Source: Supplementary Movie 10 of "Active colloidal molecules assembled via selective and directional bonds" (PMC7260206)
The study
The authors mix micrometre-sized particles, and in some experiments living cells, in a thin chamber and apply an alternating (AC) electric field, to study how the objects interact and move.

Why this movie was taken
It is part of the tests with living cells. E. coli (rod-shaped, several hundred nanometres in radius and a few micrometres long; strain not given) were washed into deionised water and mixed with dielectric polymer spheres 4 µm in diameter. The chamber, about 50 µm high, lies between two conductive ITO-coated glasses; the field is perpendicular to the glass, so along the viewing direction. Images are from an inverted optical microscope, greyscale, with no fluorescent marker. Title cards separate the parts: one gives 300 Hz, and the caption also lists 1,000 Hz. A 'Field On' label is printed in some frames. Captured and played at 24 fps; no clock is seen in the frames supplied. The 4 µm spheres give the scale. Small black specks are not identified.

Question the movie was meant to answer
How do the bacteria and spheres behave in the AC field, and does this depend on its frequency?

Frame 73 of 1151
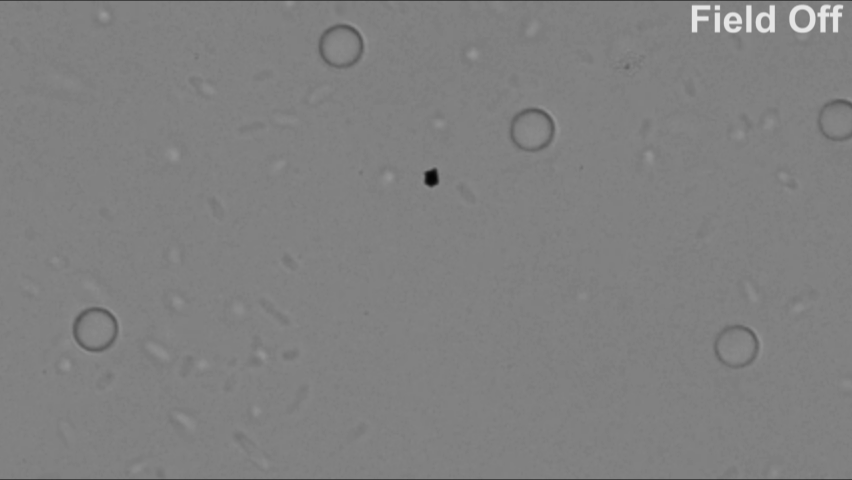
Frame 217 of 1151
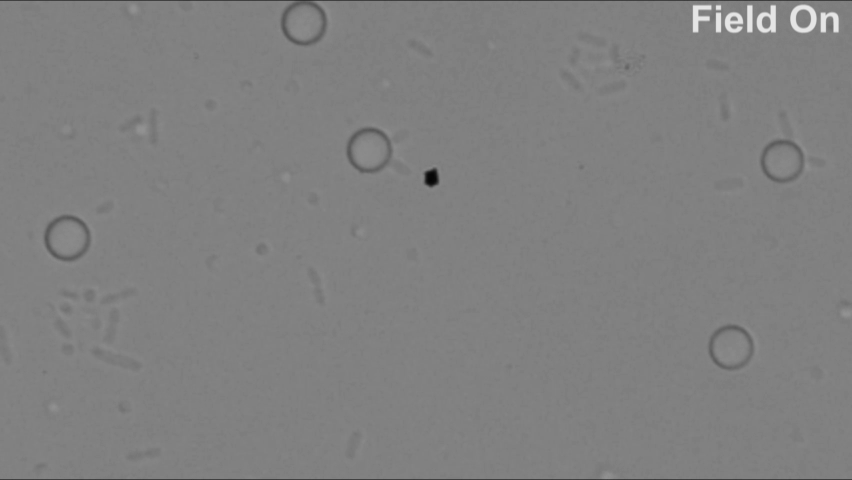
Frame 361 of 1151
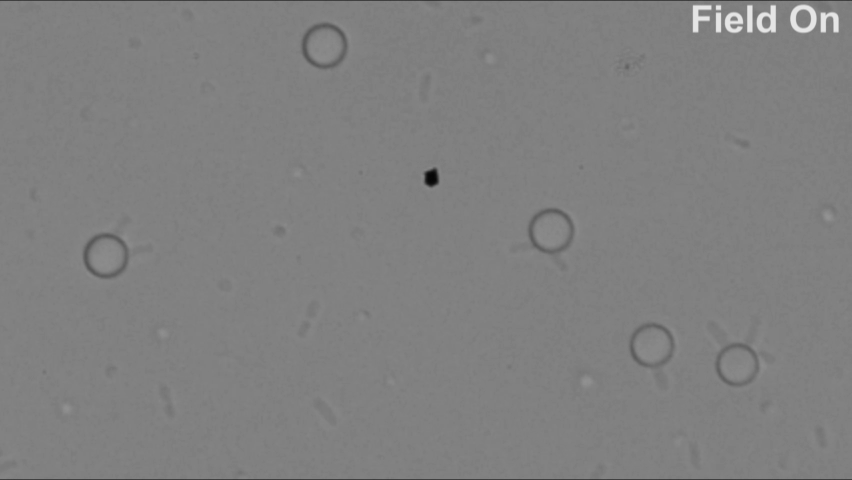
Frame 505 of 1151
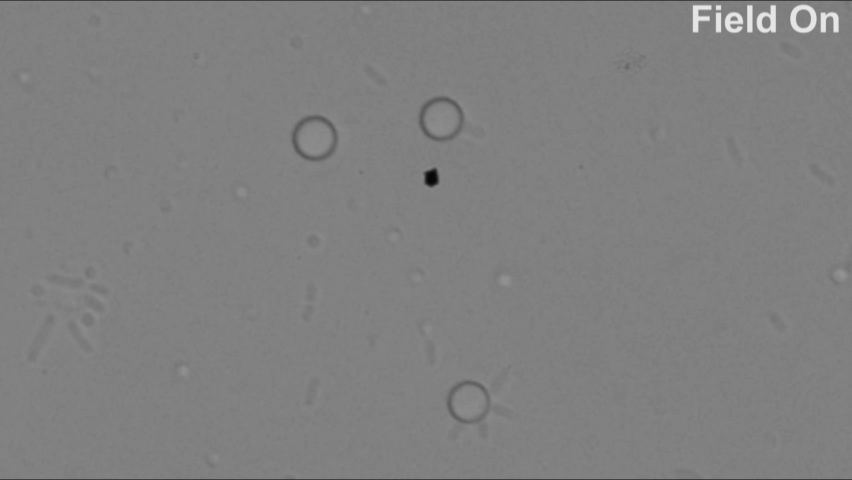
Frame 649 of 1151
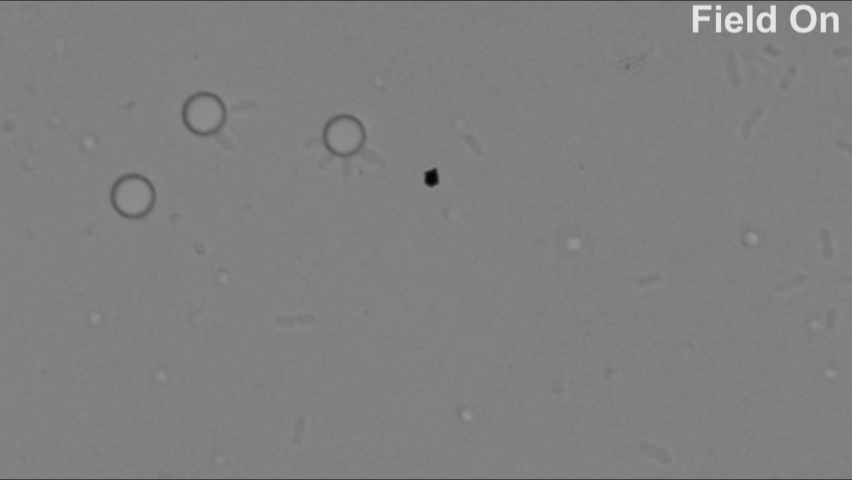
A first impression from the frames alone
Bacteria alone form travelling assemblies: polar groups of flat and standing cells move fast, while a more symmetric ring barely moves. Seen: a loose group of about ten cells, with round spots on one side and flat rods on the other, crosses several body lengths at roughly 4-5 µm/s while keeping gaps between its members. A similar group, possibly the same one returning, later travels upward at about 4 µm/s with long rods mainly at the rear. In the same field and at the same time, a more closed ring of rods shifts only about 3 µm in almost 3 s. Inference: standing cells may play the part of the sphere and flat cells the trailing rods, so posture differences within one cell population would make the flow one-sided. The symmetric ring is an accidental internal control. The background describes only cell-sphere mixtures, so propulsion needing no sphere is the least expected behaviour here.

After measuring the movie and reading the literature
Bacteria alone form travelling clusters under AC field
With a 300 Hz field on, E. coli gather into groups that contain no plastic sphere, and four of the five groups seen glided as units at about 4-6 micrometres per second for at least a second, the smallest being one bright raised spot with one or two rod-shaped cells.

What drives these groups, and what sits at their centre, was not tested: the movie has no tracers, stain, focus stack, killed cells or cells-only sample, and all groups come from one recording.

What is seen is firm. The paper says that flat bacteria attach to a 4 um sphere and push it. The same 300 Hz view holds five groups with no sphere in them. Four of five travelled faster than 3 um/s for at least a second: group 1 at 6.1 um/s over 24 um, group 2 at 4.1 um/s over 22 um, a small group at 4.65 um/s over 23 um, and the ring at 6.4 um/s before it stalled. The fifth moved about 1.1 um/s. Isolated cells had medians of 0.8-1.9 um/s with little common drift, and about 0.5 um/s before the field. Sphere assemblies moved mostly at 3-5 um/s. None is seen in the 1,000 Hz part or in Movie 12 (0 of 1).

Averaging along the paths shows a faint raised core in all three large groups. The small group makes the design plain: one bright spot with one rod moves away from that rod; after meeting a second rod it reverses and runs down-left with the spot mostly leading. The spot resembles the end-on cells of the 1,000 Hz part, which supports the first reader's idea that a standing cell takes the place of the sphere. In the large groups the core could be debris.

Several measurements go against the full interpretation. 'Flat cells trail, standing cells lead' fits group 1 (18 degrees) but not group 2 (53 degrees); spots turn into rods while group 1 travels on. Polarity does not separate group 2 from the stalled ring. On sphere assemblies, where the rule should hold, the heading index gave 36 degrees and 6 of 11 samples under 45, so it is coarse. The ring is not a clean control: it slowed as a front cell arrived, but a member had already reached a fixed speck at frame 165, before the slowing, and stayed near it until about 257. It was still slow after clearing, but the causes cannot be separated.

Propulsion by one-sided flow, with rest when satellites are symmetric, is known for synthetic cores and satellites (PMC12369011), and the source has yeast-E. coli molecules (Fig. 6c). What remains new is one bacterial species apparently supplying both core and satellites. It is a new case of a known kind. Cells only at 300 Hz, a membrane dye with a focus stack, and killed or non-flagellated cells would decide.

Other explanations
1. Core is debris or a clump rather than a cell (about 25%): cores of groups 1 and 2 are irregular; the ring core looks rod-like and the small group's core matches an end-on cell. Not excluded.
2. Ring stalled on the fixed speck at about (628,66), not because it closed (about 40%). Against my earlier view: a member overlapped the speck (0.4 um) at frame 165, before the slowing (7.1 um/s at 165, 4.7 at 169, 2.3 at 173), while the front cell reached its bound distance (2.2 um) only at 177; a member stays within about 2 um of the speck until about 257. For closure: after clearing (261-269) speed is still 0.8-2.6 um/s. The speck's focal plane is unknown; the two causes cannot be separated.
3. Ring's early speed is a switch-on transient (about 15%): group 1 keeps 5-6.4 um/s for 4 s.
4. Bulk flow or stage drift (under 3%): headings differ, background mean vector small.
5. Flagellar swimming (about 5%): field-off cells are slow, but no killed or non-flagellated cells.
6. Pull from nearby spheres: may add to group 1, which runs beside a sphere also moving left; group 2 has no near sphere on most of its path.

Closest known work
PMC12369011 (opened in part; nearest by mechanism): SiO2 core and PS satellites in a perpendicular AC field, propelled with satellites behind, stationary when symmetric. Same core-satellite design; differs in using two synthetic materials.
PMC7260206 (opened; source): sphere-E. coli and yeast-E. coli molecules, same field and similar motion; differs in needing a sphere or yeast core.
PMC8928473 (opened in part; review): cites EHD dimers and assembled clusters, and AC-field cyanobacteria chains; no travelling cell-only group in the passages read.
PMC4443365 (Ma et al. 2015; not available): from memory mixes standing and lying dimers, which would be the closest analogue; a lead only.
LEFT AS NEW: one bacterial species apparently supplying both core and satellites. Searches 20, 21, 28-31, 37 found no such report, within open papers only.

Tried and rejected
Drift, splices and swimming (field-off tracks) as main causes. Rods-to-dots as a general heading rule (fails in group 2). Normalised polarity as a predictor of speed across groups (weak). Ring as a clean symmetry control (confounded by the speck; my first draft wrongly said it had cleared the speck by 231). Heading index checked on sphere assemblies: coarse. Nearest-neighbour tracking lost most of group 1; patch tracking used instead. Identity of groups 1 and 2 is not decidable.

